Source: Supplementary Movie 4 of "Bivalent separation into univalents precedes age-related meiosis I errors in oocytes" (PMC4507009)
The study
The authors film live oocytes from young and naturally aged mice through meiosis I, track the kinetochores in 3D, and examine how individual chromosomes behave.

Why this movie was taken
It follows one oocyte from an aged BDF1 mouse (16 months old), cultured after release from IBMX arrest. Left panel: 3D reconstruction of fluorescence, with 2mEGFP-CENP-C (kinetochores, green) and H2B-mCherry (chromosomes, blue), plus tracking overlays. Right panel: the tracking plot on white, empty in the first frame. Spheres are kinetochore positions; lines are connections between homologous kinetochores or trajectories. One chromosome chosen by the authors is highlighted in colours (green, orange, red, purple) that change with how they classified its state; in the right panel the others are grey. Images were taken every 3 min. The clock is hh:mm relative to nuclear envelope breakdown (NEBD), from -0:05 to 07:39. Grid unit 5 µm. The caption does not say exactly when lines are connections and when they are trajectories.

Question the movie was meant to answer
How do the kinetochores of the highlighted chromosome move and segregate during meiosis I, compared with those of the other chromosomes?

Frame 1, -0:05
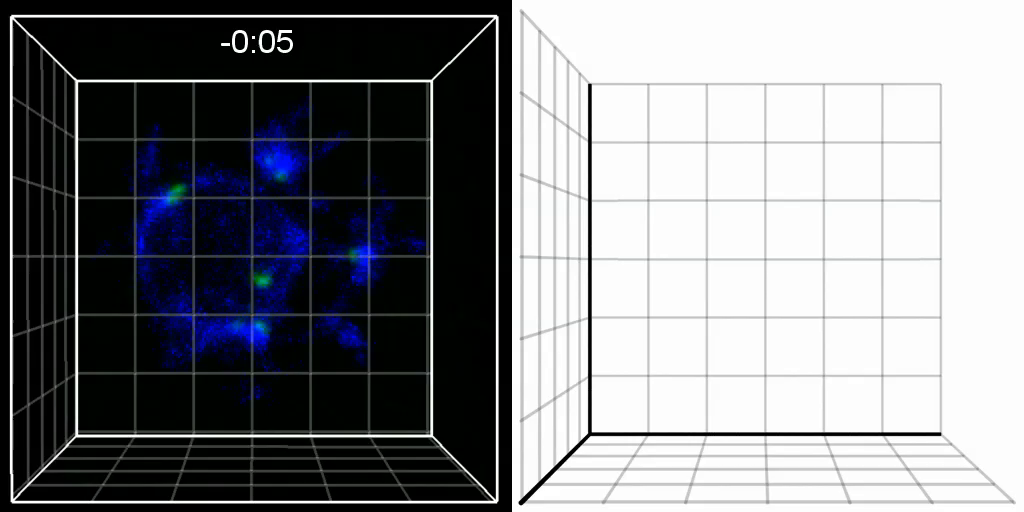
This is the nucleus of a mouse oocyte about to resume meiosis I. It should hold 20 bivalents, each a pair of homologous chromosomes joined by crossovers and by cohesin along the arms. Each homologue has two sister kinetochores that normally act as one unit, held together by centromeric cohesin, so that at anaphase I homologues part while sisters travel together. From other work, oocyte cohesin is loaded before birth, is scarcely replaced and declines with age, so in a 16-month-old female these links are probably weak. CENP-C marks the kinetochores and H2B the chromatin, so tracking can show whether one chosen bivalent stays joined, aligns and segregates like the rest.

Five minutes before NEBD, the chromosomes are still in their prophase arrangement, although IBMX, which keeps cAMP high and holds the arrest, has been removed. Chromatin forms a shell around a large, H2B-poor sphere, almost certainly the nucleolus, with further clumps and strands spread through the nucleoplasm. CENP-C appears in only a handful of foci, mostly on dense chromatin at the nucleolar rim or in outlying clumps. That is far fewer than 40 homologous kinetochores, so many centromeres are probably clustered, as is usual at this stage. No spindle-driven organisation is evident, and no kinetochores are tracked yet.

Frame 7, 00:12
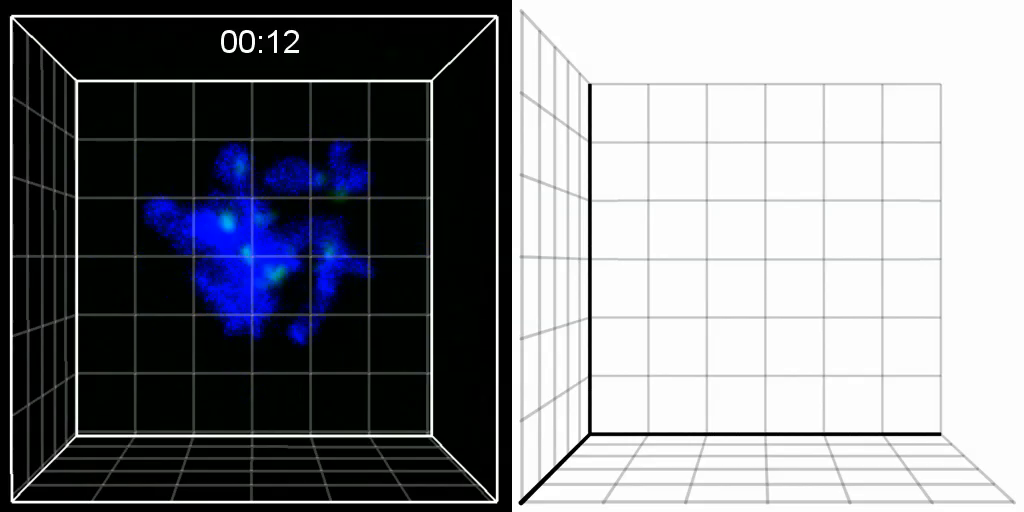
The oocyte has left prophase arrest: the nucleolus has disassembled, the envelope has broken down, and the chromatin is condensing into chromosomes. Rising CDK1 activity probably drives all three. The nucleolus goes first and fast. Its H2B-poor sphere loses about a third of its width between -0:05 and -0:02 and is gone by NEBD, leaving its chromatin shell collapsed into one dense mass. Outlying chromatin also draws inward, probably as nuclear support is lost and the chromatin compacts.

After NEBD, change is slower. By 00:12 the faint strands have become thick, smooth-edged bodies, some clearly separate around the main mass, as expected if condensin is shaping the bivalents. CENP-C still marks only a few foci, so most centromeres probably remain clustered, some where the chromatin was gathered around the nucleolus. Individual bivalents cannot yet be resolved there, which may be why tracking has not begun. The chromosomes show no ordered arrangement that would indicate a working spindle.

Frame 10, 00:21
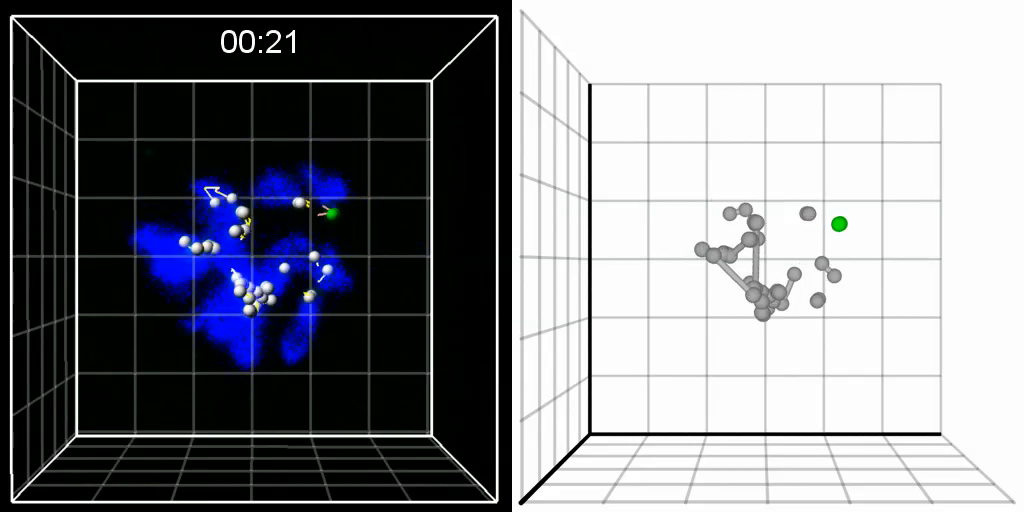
The oocyte's clustered centromeres are starting to come apart as the bivalents individualise, but nothing is aligned yet. Individual kinetochores can be tracked from 00:15. By 00:21 the groups have loosened: the compact row on one flank has spread, and a single position on an outlying chromosome has become two. The largest central group stays crowded, supporting the earlier inference of clustering.

The long grey links are present from the first tracked time point, so they are probably homologue connections. Several join different groups, showing that some bivalents have their two kinetochores micrometres apart. The highlighted bivalent sits at the periphery, its kinetochores about 1 µm apart in this view and then overlapping, with little travel.

Kinetochores increasingly face a chromatin-poor interior while the arms extend outward, as expected for mouse chromosomes, whose centromeres are near one end. Microtubules assembling inside may be drawing kinetochores inward and pushing arms out, but continued condensation could contribute, and microtubules are unlabelled.

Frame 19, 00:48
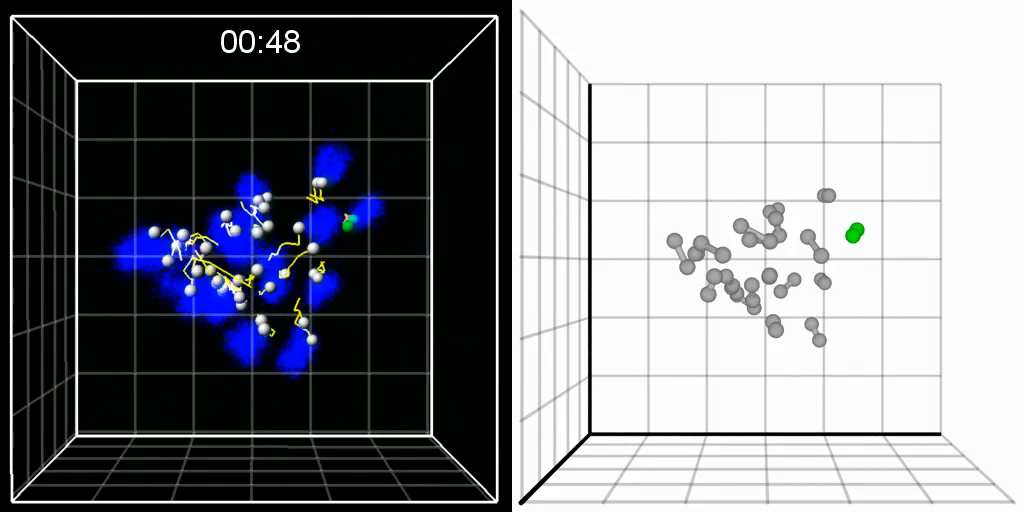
The oocyte is finishing individualising its bivalents: mixed centromere clusters break up, and homologous kinetochores end up as compact pairs. Most of this happens by 00:33. The last long link still spans about 5 µm at 00:30 and has closed up by the next time point, 00:33; by 00:48 most partners lie within about 1-2 µm in this view. Probably, homologous centromeres held in different clusters were released, letting each bivalent shorten through condensation and elastic recoil.

The whole kinetochore array meanwhile widens from roughly 12 to 16 µm. This argues against my earlier suggestion of a net inward pull. Peripheral kinetochores move outward, many with their arms leading, as expected if a growing microtubule mass pushes bivalents out, though microtubules remain unlabelled.

The highlighted bivalent separates from its neighbour, swings its arms outward and drifts 1-2 µm, mostly before 00:39, its kinetochores staying close together. Like the others, it is not on a plate, and the pairs share no common axis, so biorientation is not yet evident.

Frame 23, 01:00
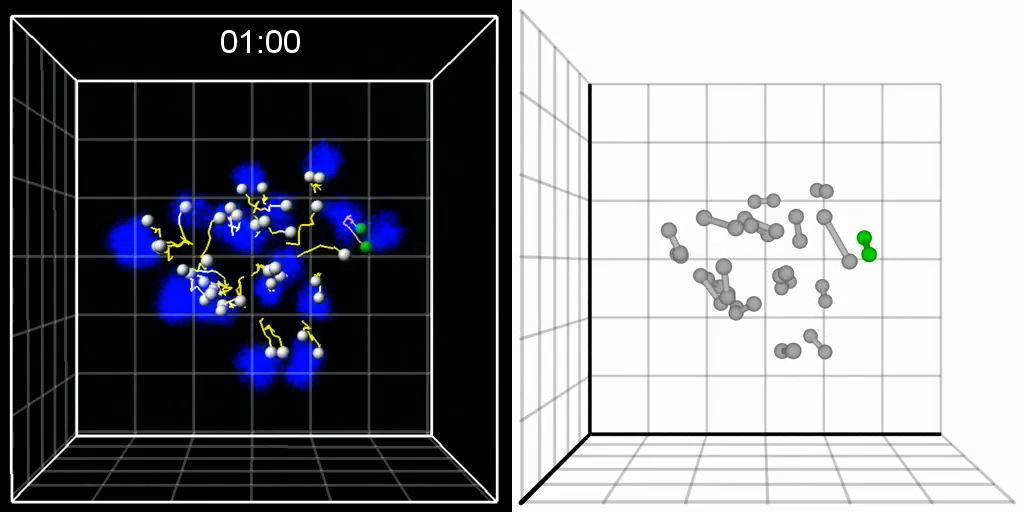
The oocyte is carrying its bivalents farther out from the centre, and microtubule forces are probably starting to pull some homologous kinetochores apart. The array grows by only 1-2 µm across, but its interior clears: kinetochores along one side move outward, and a pair on the opposite margin travels about 2 µm with its arms leading. In other mouse oocytes, chromosomes gather in this way on the surface of a microtubule ball, which then becomes a spindle.

One bivalent next to the highlighted one stretches from about 2 to over 4 µm in this view, mostly after 00:54. Both its kinetochores move, and one sits beyond the bright chromatin, as pulling would produce. Rotation may exaggerate the change. Its homologues remain linked in the tracking, so this is not evidence of separation.

The highlighted bivalent drifts outward about 1.5 µm as its kinetochores part gradually from overlapping to about 1.5 µm, which tilting could also explain. Pair axes still differ, and one cluster stays crowded, so biorientation is not established.

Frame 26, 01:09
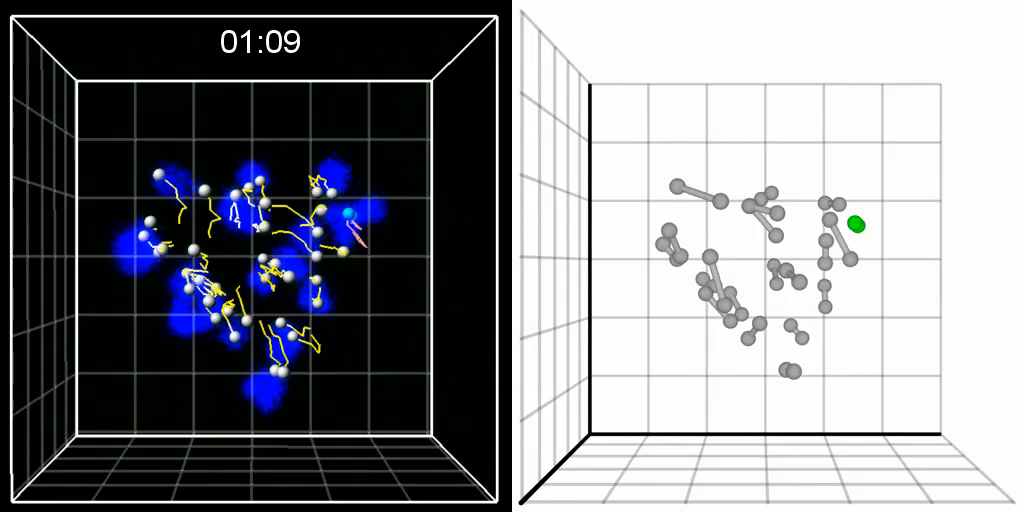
The oocyte's bivalents now travel in different directions instead of only outward, as if microtubule forces are acting on each one separately. A bivalent from the interior travels about 3 µm to one flank, where three pairs now form a row, while another moves about 3 µm outward on the opposite side. Two neighbours diverge, one outward and one about 2 µm inward. This fits chromosomes sliding over the surface of a microtubule ball, though microtubules are unlabelled.

More bivalents appear stretched. The outward-moving one lengthens steadily from about 3 to 4 µm, and one in the loosening crowded group exceeds 4 µm, mostly after 01:06. The neighbour stretched earlier stays near 4 µm, which makes sustained pulling more likely, although rotation could contribute.

The highlighted bivalent reverses, retreating about 2 µm as its kinetochores close up again, mostly by 01:03. Its earlier parting was therefore not lasting tension: it either lost a weak attachment or tilted. No common axis or plate exists yet.

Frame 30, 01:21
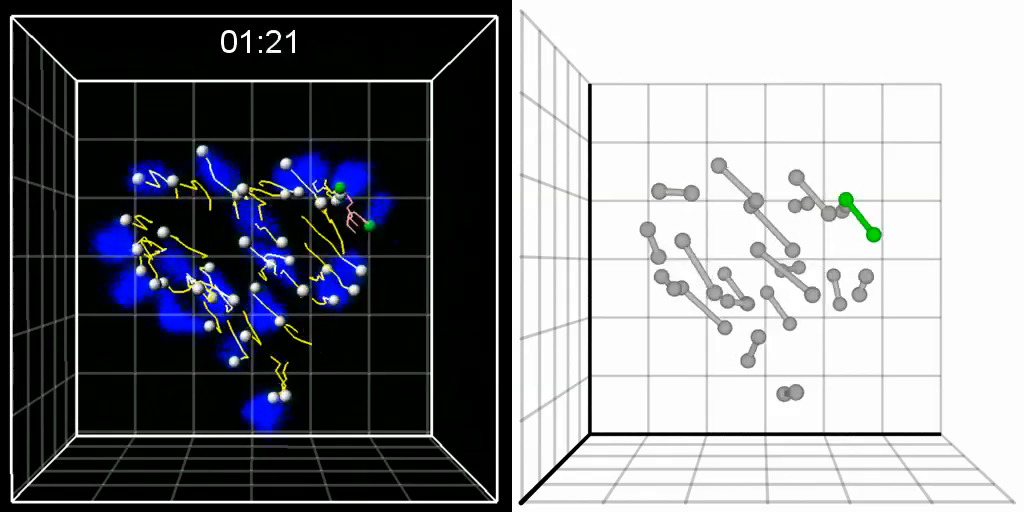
The oocyte's microtubule forces are acquiring a shared direction: many bivalents now stretch along roughly the same oblique axis, which was not apparent at 01:09. By 01:21 about eight pairs, including the highlighted one, lie near this axis, most 3-6 µm long in this view. Probably the microtubule mass is becoming bipolar. In other mouse oocytes stable end-on attachments form hours later, so this early tension may rest on lateral or short-lived contacts.

The highlighted bivalent joins in progressively, its kinetochores moving from overlapping to nearly 4 µm apart, mostly after 01:12. Steady lengthening together with many others makes opposing pulls likelier than tilt alone. The homologues remain linked in the tracking, so this is not evidence of separation.

The response is uneven. An outlying bivalent stays short while drifting about 2 µm farther out, and an off-axis pair shortens from about 4 to 3 µm, suggesting missing or unbalanced attachment. No plate has formed, and biorientation remains provisional.

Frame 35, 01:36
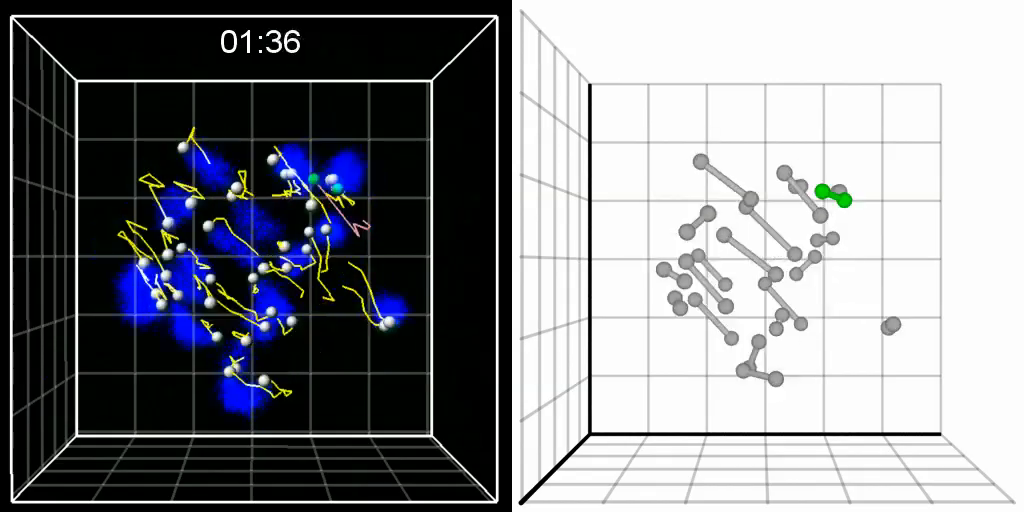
The oocyte keeps the shared axis of tension, with about eight bivalents still stretched along it, but attachments on other bivalents appear unstable. The highlighted bivalent held its stretch of nearly 4 µm until 01:30, then shortened to about 2 µm within one 3-minute step as its outer kinetochore closed on its partner. Such a collapse fits loss of one attachment and elastic recoil, although tilt may contribute. The bivalent then turns off-axis, having moved 2-4 µm inward, its homologues still linked.

Several other peripheral bivalents also move inward, so the main array narrows from about 19 to 16 µm. The earlier short outlier reverses, moving back about 3 µm as its kinetochores spread to nearly 3 µm, probably because it has gained new microtubule contacts. Another goes the opposite way, leaving the group by about 4 µm with its kinetochores close together. Its path runs roughly along the shared axis, so it may be drawn toward one forming pole, though outward pushing is also possible. No plate has formed.

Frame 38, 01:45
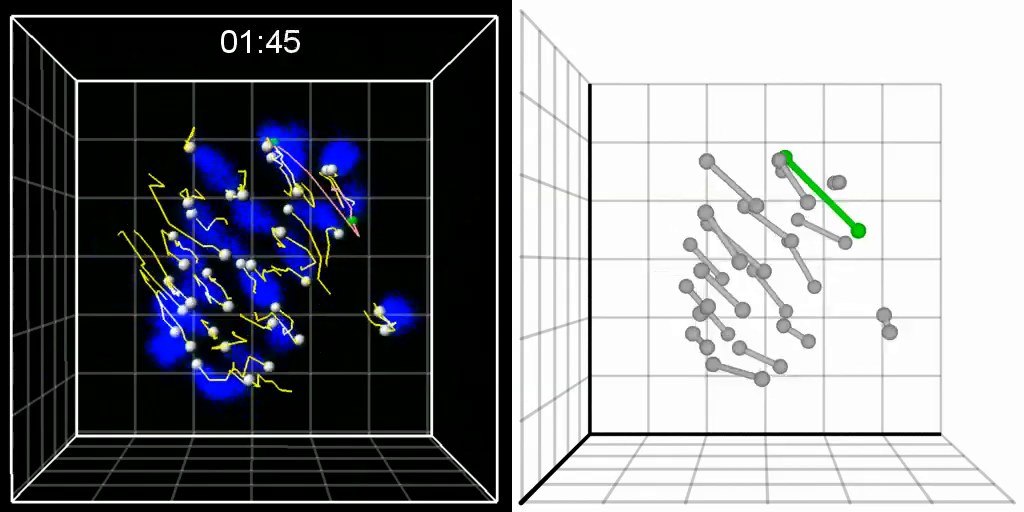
The oocyte's forming spindle is now bringing previously unaligned bivalents under tension along the shared axis. Three short, off-axis pairs swing onto it and lengthen to about 4-5 µm, consistent with attachments being remade toward opposite poles. Stretched bivalents increasingly lie side by side, but their centres remain staggered and no plate has formed. The far outlier stays apart, its kinetochores at most about 1.5 µm apart.

The highlighted bivalent stretches fastest, its kinetochores parting from about 2 to 4.5, 7 and nearly 9 µm in successive 3-minute steps, becoming the longest pair in this view. Both move outward, too far for tilt alone given its earlier length. The tracks indicate that the kinetochore that collapsed inward has passed its partner, so the homologues have exchanged sides. Recoil alone, suggested earlier, cannot explain that; probably it was recaptured from the opposite pole. Such extreme extension could reflect weak cohesion, but the tracking link does not establish whether the homologues remain physically joined.

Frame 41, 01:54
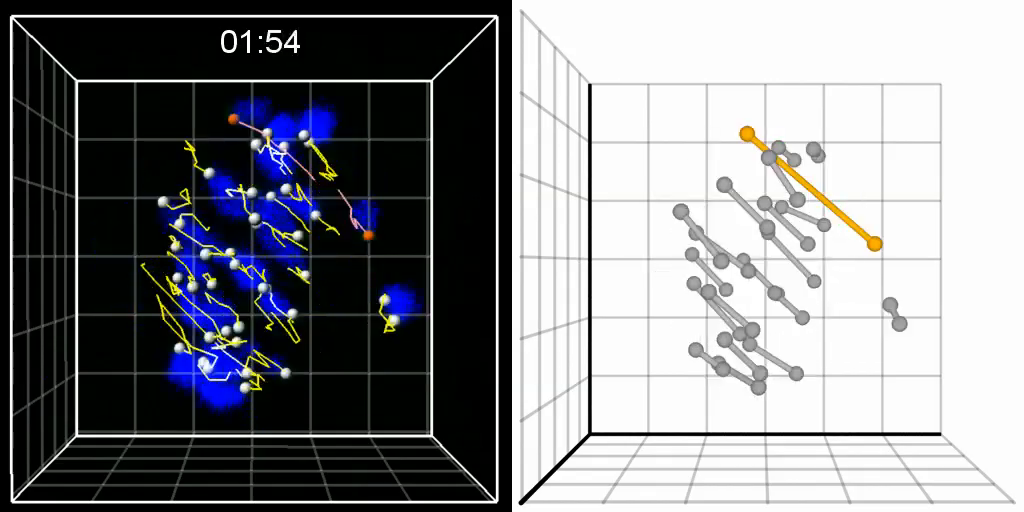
The highlighted bivalent gives way and becomes grossly overstretched, its homologues now held by a thin thread at most. Its kinetochores, about 9 µm apart at 01:45, hover around 10-11 µm through 01:51, then part to over 14 µm in one 3-minute step, both moving outward in opposite directions. By 01:54 each kinetochore has its own small H2B mass, with no obvious chromatin bridge between. The authors change its classification here but keep the homologues linked, whereas another movie of this study draws known univalents without a link. Full separation is therefore not established; a connection too thin for H2B to show is at least as likely.

This is not anaphase, since the other bivalents remain linked at several µm and keep their shared axis. Global separase activation is thus unlikely; weak arm cohesion or a poorly placed crossover probably yielded under opposing pulls. Each homologue still moves as a single tracked unit.

The rest gather into a broad band roughly across that axis, still staggered. One unstretched pair beside the highlighted chromosome drifts about 3 µm outward, while the far outlier remains isolated.

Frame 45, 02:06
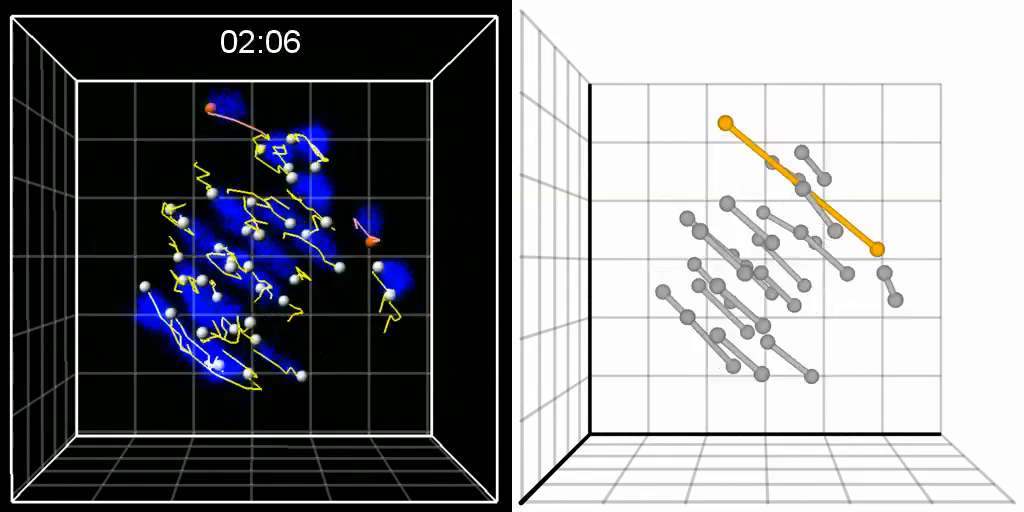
The two highlighted homologues come to rest far apart, probably near opposite ends of the forming spindle, while the remaining bivalents come under more uniform tension. Their kinetochores go from about 14 to 16.5 µm apart by 01:57, both moving outward, then hold that spacing through 02:06. A fast run followed by a halt fits each homologue being carried poleward until it nears a pole, or until a last thin connection becomes taut; the movie does not separate these. Their H2B masses stay apart with no visible bridge, and each keeps one tracked kinetochore, but the authors still draw the pair as linked.

The unstretched bivalent beside them swings onto the shared axis and reaches about 3 µm, and short pairs at the opposite edge also align. There, one kinetochore slides steadily about 6 µm outward along the axis, consistent with new microtubule capture. The bivalents now lie largely parallel, though still staggered.

The isolated bivalent moves 2-3 µm toward the nearer highlighted homologue, with only slight stretching. Their proximity suggests that both are near the same pole, but no pole is labelled.

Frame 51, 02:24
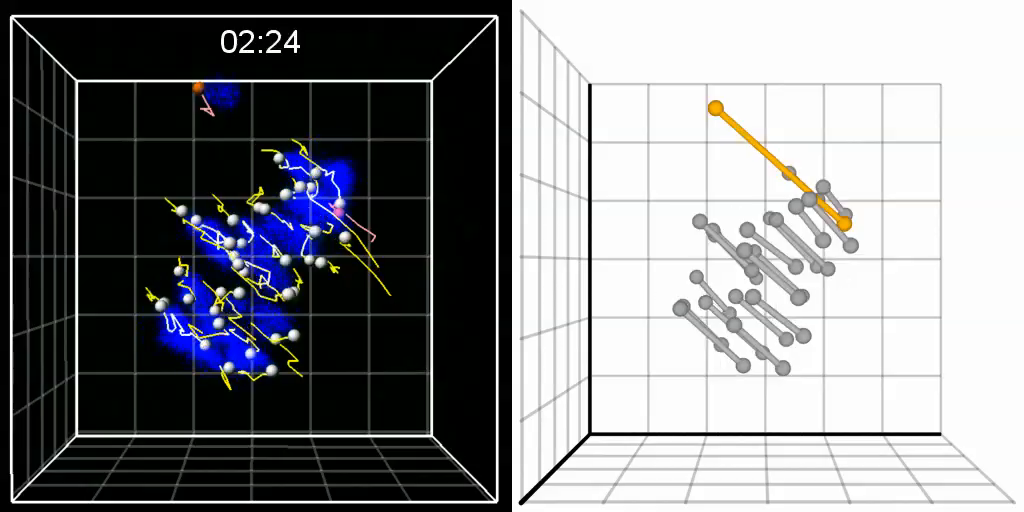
The two highlighted homologues, which behaved alike until now, take different courses: one returns to the chromosome band, while the other stays poleward. The first moves about 4 µm inward, mostly by 02:18, reaching the end of the band, and brings the kinetochores from about 17 to 12 µm apart. The outer position was therefore not stable. It may be drawn back by a remaining thin connection, carried along microtubules by a kinesin such as CENP-E, or pushed by polar ejection forces. Only one tracked position is shown for it, so sister attachment to opposite poles is unproven, and the authors keep the pair linked in the same class. Its partner wavers by 1-2 µm, then moves about 2 µm outward again by 02:24, consistent with attachment to one pole.

The isolated bivalent joins the band on a nearly parallel path, its kinetochores parting from about 2.5 to 5 µm as it swings onto the shared axis, so it has probably bioriented. The other bivalents draw into a tighter belt across that axis, although their centres remain staggered.

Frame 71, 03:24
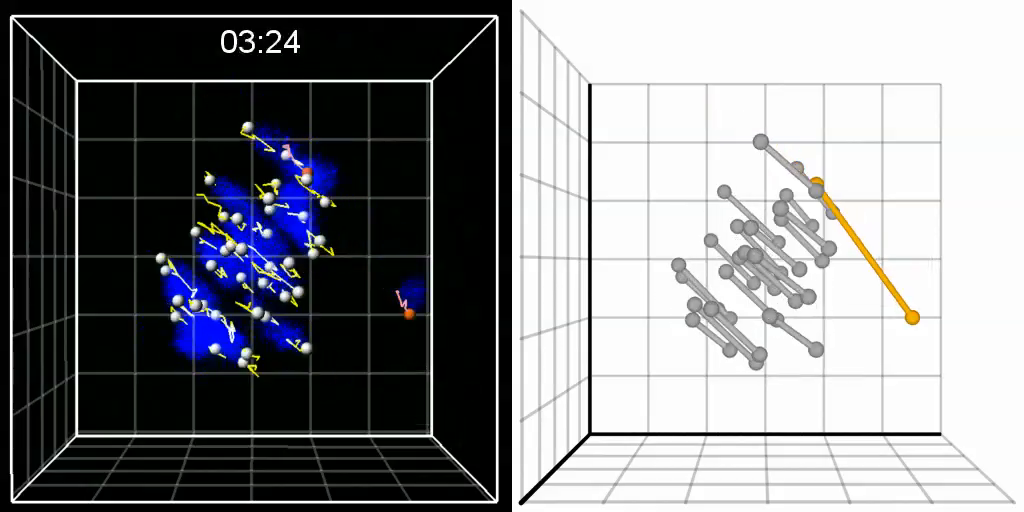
The two highlighted homologues shift along the spindle in the same direction, one after the other, as if still loosely tethered, while the intact bivalents hold the middle. The one in the band leaves first, moving about 6 µm toward the opposite pole by 02:45 and a few µm more by 03:24. Its partner, until now poleward, travels about 8-9 µm into the end of the band by 02:54, then edges 1-2 µm deeper. Each keeps its own H2B mass. The main band stays within about 1 µm along the axis, so drift of the whole spindle cannot explain this.

The two kinetochores stay about 12-17 µm apart throughout and never change their order along the axis. A thin, elastic connection would do this, the leading homologue dragging its partner after it. Two univalents with separate attachments could also do so, if one was pulled poleward while the other congressed. Either way, neither earlier position was stable, which argues against lasting sister biorientation in the homologue that had been in the band.

One bivalent offers a contrast: it strays about 4 µm toward the same pole by 02:45, then returns by 02:54, still paired. The others remain stretched in parallel, though staggered, with no sign of anaphase.

